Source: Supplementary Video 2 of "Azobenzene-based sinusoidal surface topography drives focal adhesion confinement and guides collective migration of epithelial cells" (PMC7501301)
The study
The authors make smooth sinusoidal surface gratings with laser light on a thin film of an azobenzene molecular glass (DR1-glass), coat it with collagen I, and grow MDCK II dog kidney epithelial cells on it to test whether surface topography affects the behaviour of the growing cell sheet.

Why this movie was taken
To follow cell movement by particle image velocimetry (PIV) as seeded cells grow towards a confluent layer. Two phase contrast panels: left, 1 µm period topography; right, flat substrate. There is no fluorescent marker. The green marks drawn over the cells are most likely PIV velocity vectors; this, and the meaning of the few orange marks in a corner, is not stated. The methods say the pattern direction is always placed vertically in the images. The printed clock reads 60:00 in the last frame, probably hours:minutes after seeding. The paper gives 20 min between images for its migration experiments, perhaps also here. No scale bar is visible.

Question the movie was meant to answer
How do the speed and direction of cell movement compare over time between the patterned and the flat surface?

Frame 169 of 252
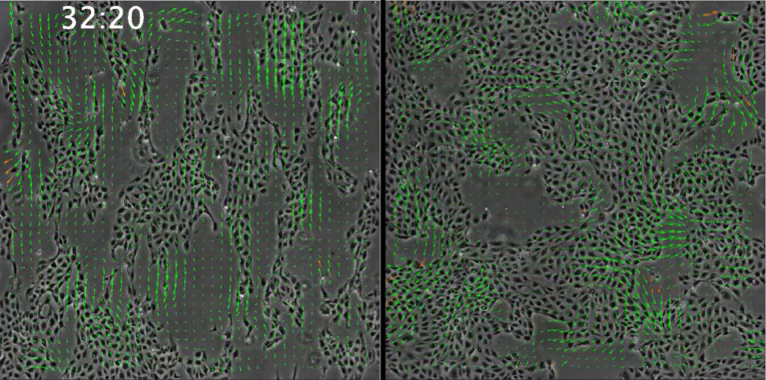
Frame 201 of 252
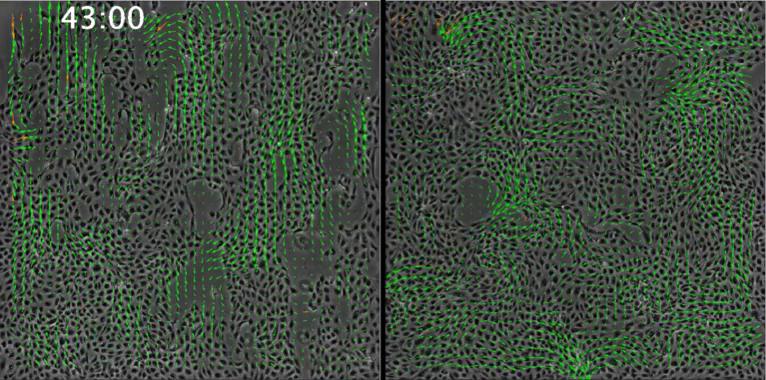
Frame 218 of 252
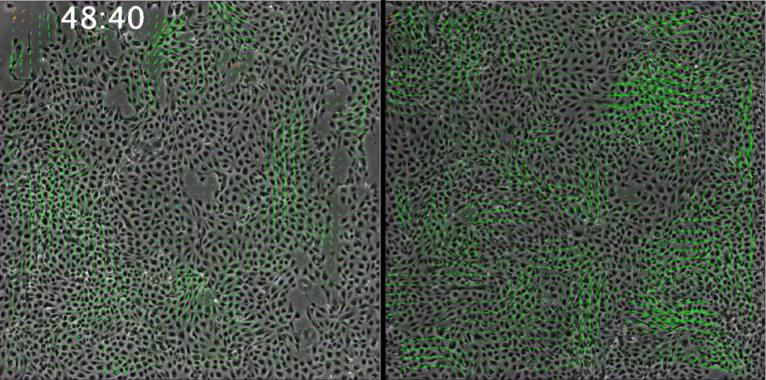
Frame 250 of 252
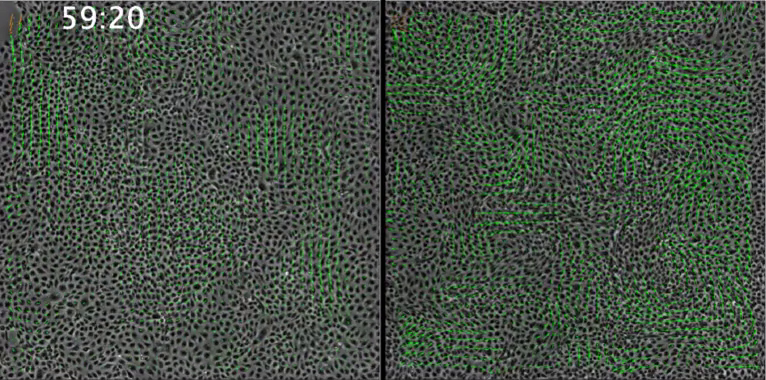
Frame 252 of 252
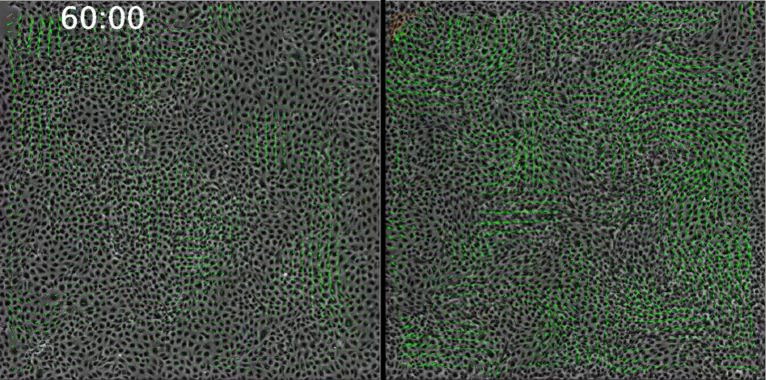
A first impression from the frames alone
Opposite streams run side by side on ridges, where the flat sheet bends and swirls. Two neighbouring streams on the ridges run along the pattern in opposite directions from about 44:00 to 48:40, and one later dominates. No closed swirl comparable to the flat sheet's is seen. A symmetric grating sets an axis but no direction, so antiparallel lanes with a shear zone between them are a possible collective state. Inference: the ridges may raise friction or reduce protrusion crosswise, stretching vortices into lanes. Coupled cells must then slip or exchange neighbours at the lane border.

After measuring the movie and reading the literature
Cell streams on ridges run both ways
In the one wide field filmed of a kidney cell sheet on fine parallel ridges, groups of cells move along the ridges in both directions; the flat sheet has opposed flows just as often, and what differs is that motion on the ridges keeps to one axis.

First, what came out against the claim or could not be tested. There is one wide ridge field, so lanes could not be replicated. Crosswise anticorrelation of the along-ridge velocity, the direct signature of antiparallel lanes, is stronger on ridges than on flat in only 1 of 12 three-hour windows. Flow of both signs occurs in 12 of 12 windows in both panels. The flat sheet has opposed bands, mostly crosswise, of similar strength (0.59 of rms, against 0.57 on ridges). Cells were not tracked, so neighbour exchange, friction and protrusion are untested.

What is seen: on the 1 µm ridges, between 44:00 and 48:20, a stream on the left runs up at about 1.0 px per frame while one on the right runs down at about 1.06. The left stream builds from frame 192 and persists to frame 245; the right fades to about 0.4. I measured this from cell texture, and it agrees with the drawn arrows. The cell-free pocket stays put to frame 222, so drift cannot make the lanes. The two streams do not touch: their cores lie about 235 px apart with a slow zone between. Swirls are about half as common on ridges after frame 204 by one score (5.5 against 11 per window) but not before, and other scores are mixed.

What the ridges clearly add is the axis. Axis order is higher on ridges in 11 of 11 windows and in 4 of 4 windows of the Video 3 control field. Along-ridge velocity is relatively longer-correlated along than across in 9 of 12 windows. The simplest reading is contact guidance that sets an axis but no sign; gap closure probably feeds some streams.

The paper plots axis order without sign and a mean flow (Fig 2d,e); I found no opposite streams in what I read, and Fig S4 was known by legend only. In this field ridge cells are slower on average than flat cells from frame 181 while net flow on ridges grows, so the Fig 2d peak may reflect one direction winning. That is inference.

Leclech et al. 2022 (PMC9120158) already describe periodic antiparallel endothelial streams on microgrooves and cite transient streaming in epithelium on aligned collagen. What is left as new is a single-field MDCK example on a 1 µm grating, without their periodicity or contrast with flat.

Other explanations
(1) Gap filling: lanes end near pockets before about 48 h, but the left stream persists to frame 245. Contributor, 0.35; not separately tested. (2) Elongated rolls: strong circulation at x 234-246 between the x 190 up and x 280 down lanes; against, elongated rings do not consistently favour ridges (frames 222-248, R 45: 4.0 against 5.7 on flat). 0.35 as a geometric description. (3) A periodic active-nematic laning state as in endothelium: one field, 2-3 lanes, no stable spacing, and the anticorrelation test came out against it in 11 of 12 windows. 0.12. (4) Artefact: opposite signs cannot come from drift and my PIV agrees with the arrows; below 0.03 for the lanes, about 0.1 for part of the late mean upward flow.

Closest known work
PMC9120158 (Leclech et al., Nat Commun 2022), opened, passages read. Same: unconfined monolayer on microgrooves, antiparallel streams along the grooves, swirling on flat, shear at borders, active-nematic model. Differs: HUVECs, 5 µm wide grooves 1 or 5 µm deep, streams 100-150 µm wide, periodic and stable, almost absent on flat by their profile test. Left as new here: only the cell type and the 1 µm sinusoidal grating, in one field, without the periodicity or the flat contrast. It also cites transient antiparallel streaming of epithelial cells on aligned collagen (Haga et al. 2005, PMC1305274), which I could not open. PMC5618285 (lens epithelium on grooves): seen in search only.

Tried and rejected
A strict arrow mask removed the densest streams and was replaced. Topological vortex counts did not separate panels: 11.0 against 10.5 per window in 204-221, 15.3 against 11.7 (more on ridges) before, 7.3 against 10.0 after. Elongated-ring scores were mixed: at R 45, 14.1 against 7.6, 8.5 against 6.0, then 4.0 against 5.7. Lane elongation: 2.08, 1.67, 1.54 on ridges against 1.76, 1.54, 1.93 on flat. First Video 3 script failed and was rerun.

